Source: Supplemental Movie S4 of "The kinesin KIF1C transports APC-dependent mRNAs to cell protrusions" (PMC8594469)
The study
The authors track single mRNA molecules in living cultured cells to learn how certain mRNAs are moved within the cytoplasm, and which parts of the cytoskeleton and which motor proteins are involved.

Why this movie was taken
It is the after-drug half of a pair (Movie S3 is the same cell before the drug). A live NIH/3T3 mouse fibroblast, plated on fibronectin, is filmed 15 min after adding cytochalasin D, which disrupts actin filaments. It expresses a reporter mRNA (β-globin coding sequence, 24 MS2 sites, mouse Net1 3'UTR) and MCP-GFP (green), which binds the MS2 sites so reporter RNA appears as spots. Left: raw signal. Right: the same signal with accumulated tracks of individual RNA spots overlaid; only tracks longer than 2.5 s are shown, and warmer colours mean straighter tracks. Spinning disk confocal, 6.67 frames per second; the printed clock runs from 0 to 55 s. Scale bar 5 µm.

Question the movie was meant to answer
How do the reporter RNA spots move after cytochalasin D treatment?

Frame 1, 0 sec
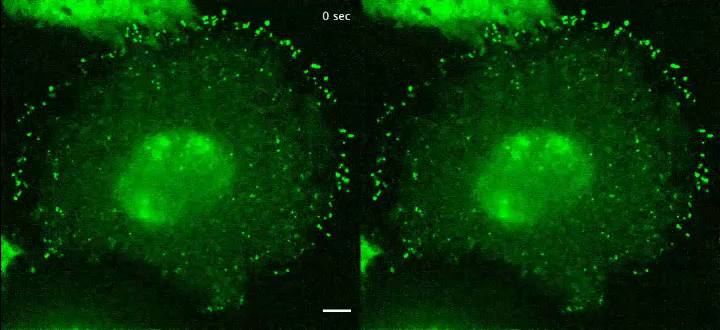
This fibroblast carries a reporter mRNA whose Net1 3'UTR acts as an address. In other work on mouse fibroblasts, this UTR sends RNA to protrusions along microtubules, with the kinesin KIF1C and the protein APC implicated, and RNAs there can gather into clusters. Delivery near the site of use could let the cell control where the encoded protein is made. Actin filaments could also matter, as tracks for myosin, as anchors at the edge or as a meshwork that hinders RNA movement. Cytochalasin D caps growing filament ends and disrupts this network, so any straight, sustained runs that persist would argue against a need for intact actin, and their loss would argue for one.

Fifteen minutes into treatment, the cell is still broadly spread and its reporter is still peripheral: large, bright MCP-GFP spots line much of the edge, probably clusters of several RNAs, while smaller, dimmer spots, likely single or few molecules, are scattered through the cytoplasm. The nucleus holds a diffuse MCP-GFP pool, probably mostly unbound coat protein; its brighter patches could include RNA, but this frame cannot settle that. The edge population may have been laid down before the drug, so it does not show ongoing transport. No tracks have accumulated yet, so motion remains untested.

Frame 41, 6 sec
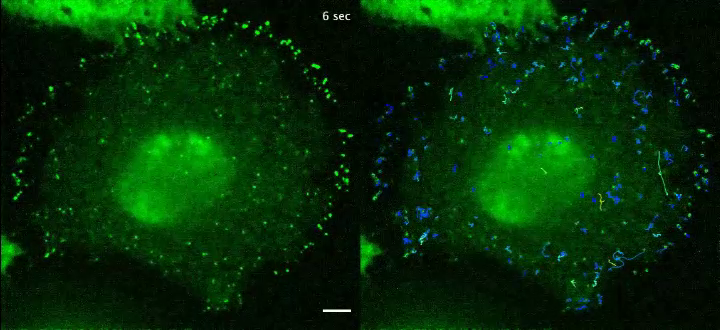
Directed RNA transport is still working 15 min into cytochalasin D, though only a few RNAs are using it at any moment. One reporter RNA in the cytoplasm between nucleus and edge covers roughly 8 µm in about 3-4 s along a nearly straight path: it runs, slows, then runs again the same way. Random diffusion would be unlikely to give such a line, and about 2 µm/s suits a motor on a microtubule, probably KIF1C or another kinesin, or dynein. Its path lies roughly parallel to the nearby edge, so it does not show delivery outward. A second RNA near the lower margin first loops locally, then travels several micrometres, so its low straightness score hides a real excursion.

Most other tracks stay compact, suggesting tethering, crowding or short diffusive moves, and the large edge clusters hold their places. Anchoring thus seems to survive too, although this movie cannot show how completely actin was disrupted.

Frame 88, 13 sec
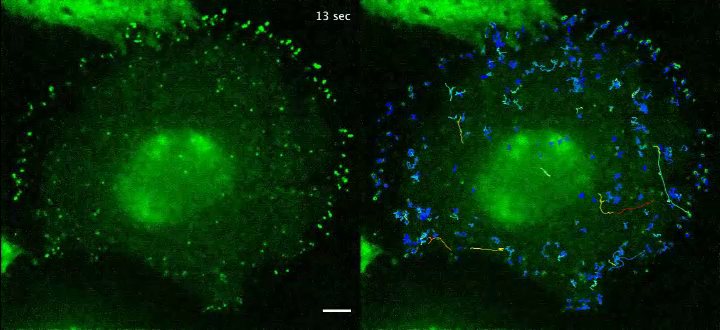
Motor-driven transport now includes outward runs despite cytochalasin D, and one ends in what looks like capture at the edge. The RNA followed in the last note bends toward the margin and stops against a bright edge cluster by about 8 s, about 13 µm along its path in 6 s. Its spot then merges with the cluster, whose signal rises by roughly 30% and holds to 13 s with a new side lobe, while a similar cluster nearby does not brighten. One delivered RNA probably docked there, although overlap without binding cannot be excluded.

Beside the nucleus, an RNA moves slowly through a curve, then runs outward about 6-7 µm in 2-3 s. The tracker splits this path, but the spot itself is nearly continuous across the gap, so this is probably one RNA engaging a motor. On the opposite side, another RNA makes a stop-and-go outward run of about 4 µm, pausing for 1-2 s.

Near the lower-left margin, two more RNAs run about 5 µm away from the cell centre. Fibroblast microtubules mostly point plus ends outward, so a kinesin, perhaps KIF1C, is a reasonable guess, though neither is labelled here. Most RNAs still jitter locally, and edge clusters stay put.

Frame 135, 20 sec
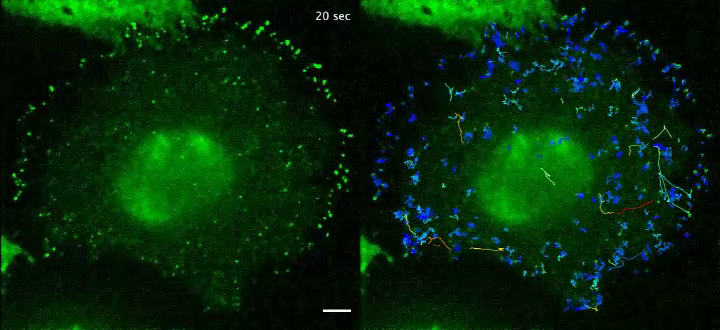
Microtubule-type transport continues, and one cytoplasmic route is now used in both senses. Near the far end of the corridor that carried the first long run, an RNA sets off back along it from about 13 s, about half a micrometre beside the earlier path. At about 15 s it swings sharply onto a diverging branch and runs about 5 µm outward at roughly 2 µm/s, reaching the peripheral cytoplasm by 18 s. Switching between opposing motors, such as kinesin and dynein, or stepping onto a neighbouring microtubule of another orientation would explain the turn. Several microtubules probably run together here and splay toward the edge. The RNA stops beside a small edge spot, but whether it joins it is unclear.

Just above this route, another RNA runs about 3 µm outward, then turns through roughly 100° at about 16 s and continues over 2 µm along a new line. It does not retrace its path, which fits a transfer to a crossing microtubule better than a simple motor reversal. Over the nucleus, an RNA that had been shifting back and forth starts a slow, steady slide, nearly 3 µm in 6 s.

Most RNAs remain local, and edge clusters hold position.

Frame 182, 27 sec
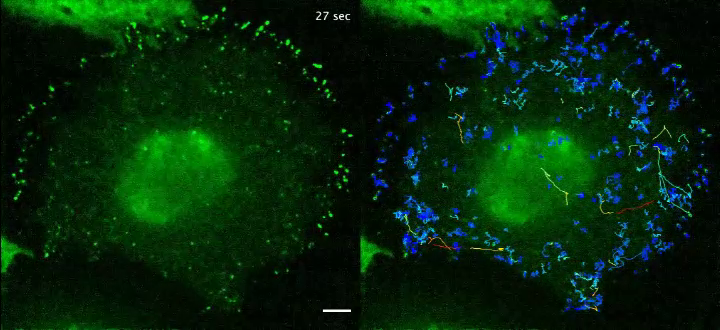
Directed transport with cytochalasin D is not limited to fast runs or to outward ones. The RNA over the nuclear region keeps making slow progress toward the nuclear rim until about 23 s, waits there for 1-2 s, then bends sharply and continues another 2 µm or so: nearly 5 µm in 7 s, under half the speed of the first long run. Such persistence is unusual for RNA inside a nucleus, which in other cells mostly diffuses or is confined, so this RNA is probably in the thin cytoplasm above or below it, on a microtubule. The bend could be a switch between crossing microtubules; the slower pace could reflect opposing motors or a different motor.

Near the lower-left margin, an RNA makes a very straight run of about 4 µm from about 20 to 23 s, crossing an earlier outward track but heading the opposite way, toward the cell centre. Dynein would fit, as would a kinesin on an oppositely oriented microtubule; neither is labelled.

The busy corridor near the opposite edge adds no comparable long run, most RNAs remain local, and edge clusters hold position. Transport is thus intermittent on any one route but continues across the cell.

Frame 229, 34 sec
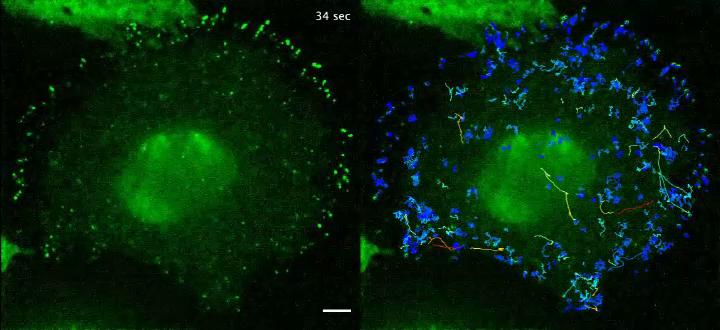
The reporter RNA over the nuclear region keeps moving much the same way and has now come out past the nuclear rim, adding about 3 µm in 7 s. It moves at nearly 1 µm/s at first, slows, almost stops from about 30 to 32 s, then picks up again along a similar line. This stop-and-go motion with a kept heading suggests an RNA held near its microtubule while motors stall, let go or pull against each other, then re-engage. Its smooth passage across the rim supports the earlier guess that it was in cytoplasm above or below the nucleus, although nuclear export cannot be fully excluded.

Between the nucleus and the tail-like extension, another RNA runs about 3 µm along a curved path at nearly 2 µm/s, around 30-32 s, ending nearer the nucleus. Its speed suggests a motor and its direction would suit dynein, although so short a run cannot settle which motor. Tracks within the extension and near the lower-left margin become denser, mostly through local wandering.

Most edge clusters hold position, but one small edge spot fades far more than bleaching would explain, so it is probably breaking up, leaving or moving out of focus. Retention is strong without being absolute.

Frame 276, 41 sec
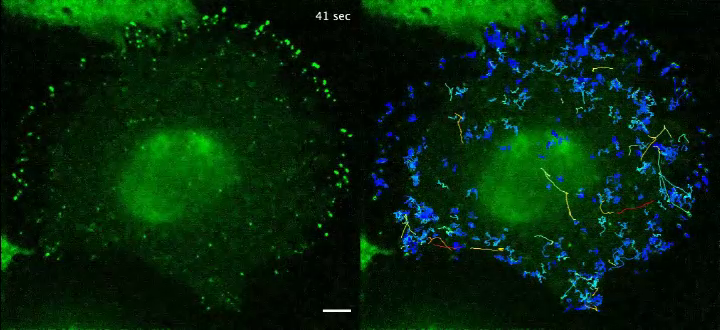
Fast directed transport continues, now with a clear reversal. Near the busy corridor, a reporter RNA first moves just over 1 µm outward at about 35 s, turns sharply, then runs about 4 µm back toward the nucleus in under 2 s, roughly 2.5 µm/s and as fast as the first long run. A change from a kinesin to dynein on the same or a crossing microtubule would fit, although no motor is labelled and a kinesin on an oppositely oriented microtubule is possible.

Between nucleus and upper edge, another RNA barely moves until about 39 s, then runs over 3 µm roughly parallel to the margin at about 2 µm/s. Almost at the same moment, an RNA near the lower-left margin leaves a slow local path and runs about 2 µm in 1 s, away from the cell centre. Both switches from near rest to a run suggest a motor engaging or overcoming a tether.

The nuclear-region track gains no more length, so that RNA has stopped, detached or left focus. Most RNAs stay local and edge clusters hold, so runs remain rare but, after cytochalasin D, still fast.

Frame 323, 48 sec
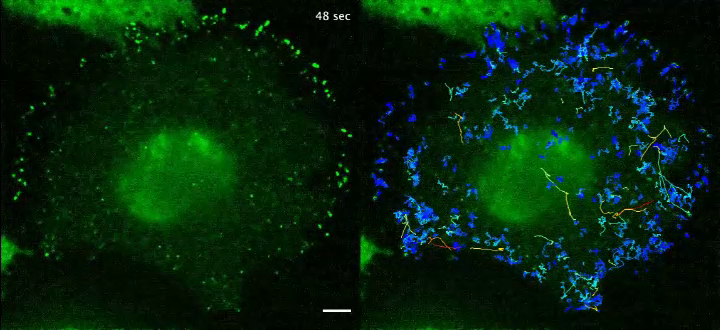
A second route, the one beside the nucleus that carried a fast outward run early in the movie, is now used again. Near the inner end of that old track one reporter RNA zigzags within about 2 µm, around 43-44 s, while a second RNA, after a short outward dash and a turn, comes in to the same spot. One of them then runs about 5 µm outward at roughly 2-2.5 µm/s, from about 44 to 46.5 s. It follows the earlier path for the first few micrometres and then leaves it on a slightly different line, which suggests microtubules that run together and then diverge. Local searching followed by abrupt directed motion suggests an RNA catching a microtubule, or its motor becoming engaged. Outward travel fits a kinesin such as KIF1C, although neither motor nor track is labelled. Reuse about 35 s later suggests that the track is still in place, and that cytochalasin D has not removed the RNA's access to it.

The run stops several micrometres short of the margin. By 48 s an RNA close to its end point, possibly the same one, is moving off on another line roughly along the edge. Most other RNAs thicken compact tracks, and edge clusters mostly hold.

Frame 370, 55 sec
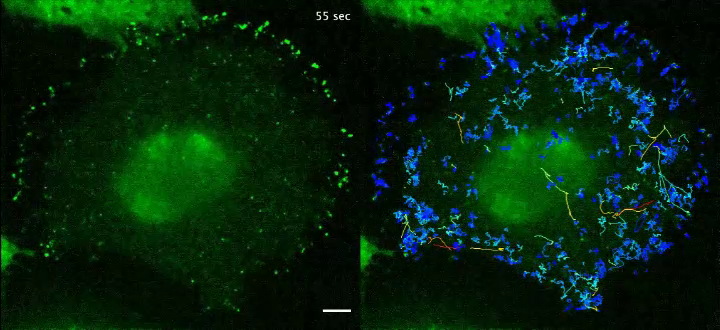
Directed transport becomes sparse in these last seconds but does not stop. Near the outer end of the reused route beside the nucleus, one reporter RNA finishes a run of about 3 µm by 49 s, pauses for about half a second, then returns over 3 µm at about 2 µm/s by 52 s along a line up to about 1 µm from its outgoing one. Its closed path earns a low straightness score although both legs look motor-driven; a switch between opposing motors or between neighbouring microtubules would explain it. No longer run appears, and other RNAs mostly add to compact tracks.

Over the whole movie, a small minority of RNAs make runs of several micrometres, mostly at about 1-3 µm/s, outward, inward and along the margin, while most wander locally. This argues against a strict need for intact actin and fits microtubule motors, although neither is labelled. Edge spots that can be followed to the end shift by only about 0.2 µm, so short-term retention persists; the cluster that probably received an RNA at about 8 s still has its extra lobe. Whether cytochalasin D changes run frequency or speed needs the pre-drug movie and more cells, and the extent of actin loss is not shown here.

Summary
The Net1 3'UTR probably recruits motors that carry reporter mRNA along microtubules, and other factors hold it in clusters at the cell edge. Fifteen minutes into cytochalasin D, both behaviours are visible. At 0 s, large clusters line much of the edge, while smaller MCP-GFP spots, likely single or few RNAs, lie in the cytoplasm. One RNA runs about 8 µm by 6 s, then turns to the edge and by about 8 s merges with a cluster, whose signal rises by roughly 30% and stays up: probable capture. By 13 s, others have run outward beside the nucleus and near the lower-left margin. At 13-18 s, an RNA uses the first corridor in the opposite sense, then turns outward. From about 14 to 34 s, an RNA crosses the nuclear region slowly, pausing and resuming. Runs toward the nucleus occur at 20-23, 30-32 and 35-37 s. At 44-46 s another RNA retraces much of the early route beside the nucleus, and at 47-52 s one goes out and back. Throughout, most RNAs wander locally and most clusters stay in place.

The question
After cytochalasin D, reporter RNAs move in three ways: most wander locally, a few make runs of several micrometres at about 1-3 µm/s, and edge clusters barely move. Long tracks at 13, 27 and 41 s, and the run added by 48 s and still visible at 55 s, show this clearly. Runs go outward, inward and along the margin, and some reverse. This argues against a strict need for intact actin and fits microtubule motors. The companion movies agree: the same cell before the drug also shows a few long runs among many local tracks, whereas in another cell the many long runs seen before the microtubule drug nocodazole are essentially gone after it. Each drug is seen in one cell, without an actin or microtubule label, so a modest effect of actin on run frequency or speed stays open.

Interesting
1. RNAs reuse routes, in one case about 35 s apart (13 and 48 s), and one corridor is used in both senses (6 and 20 s). A few stable, perhaps modified, microtubules in loose bundles may carry much of the traffic, with opposing motors or mixed polarity. I am fairly confident of the reuse, but not of its cause. Imaging RNA with labelled microtubules, then staining for detyrosinated tubulin, would test this.

2. Clusters hold position in cytochalasin D, and one probably gains an RNA delivered by a run (by 13 s), while a small edge spot fades around 27-37 s. Retention may rely on microtubule ends, APC or RNA-protein assembly, or on actin that survived the drug. I am confident of the stability and of the signal gain, less so that it is lasting capture, since it is one case. Photobleaching clusters, with an actin label and then nocodazole or APC depletion, would help.

3. One RNA crosses the nuclear region at under half the speed of the first long run, pausing without losing its heading (20-34 s). Opposing motors or weak engagement could explain this; it probably lies above or below the nucleus. Purified KIF1C averages 0.45 µm/s at 25 °C (PMC6584639), nearer this RNA's pace than that of the fast runs, but temperature and adaptors differ, so speed alone cannot name the motor. With one example, my confidence is low. Fast three-dimensional imaging with a nuclear-envelope marker, and KIF1C or dynein inhibition, would test it.

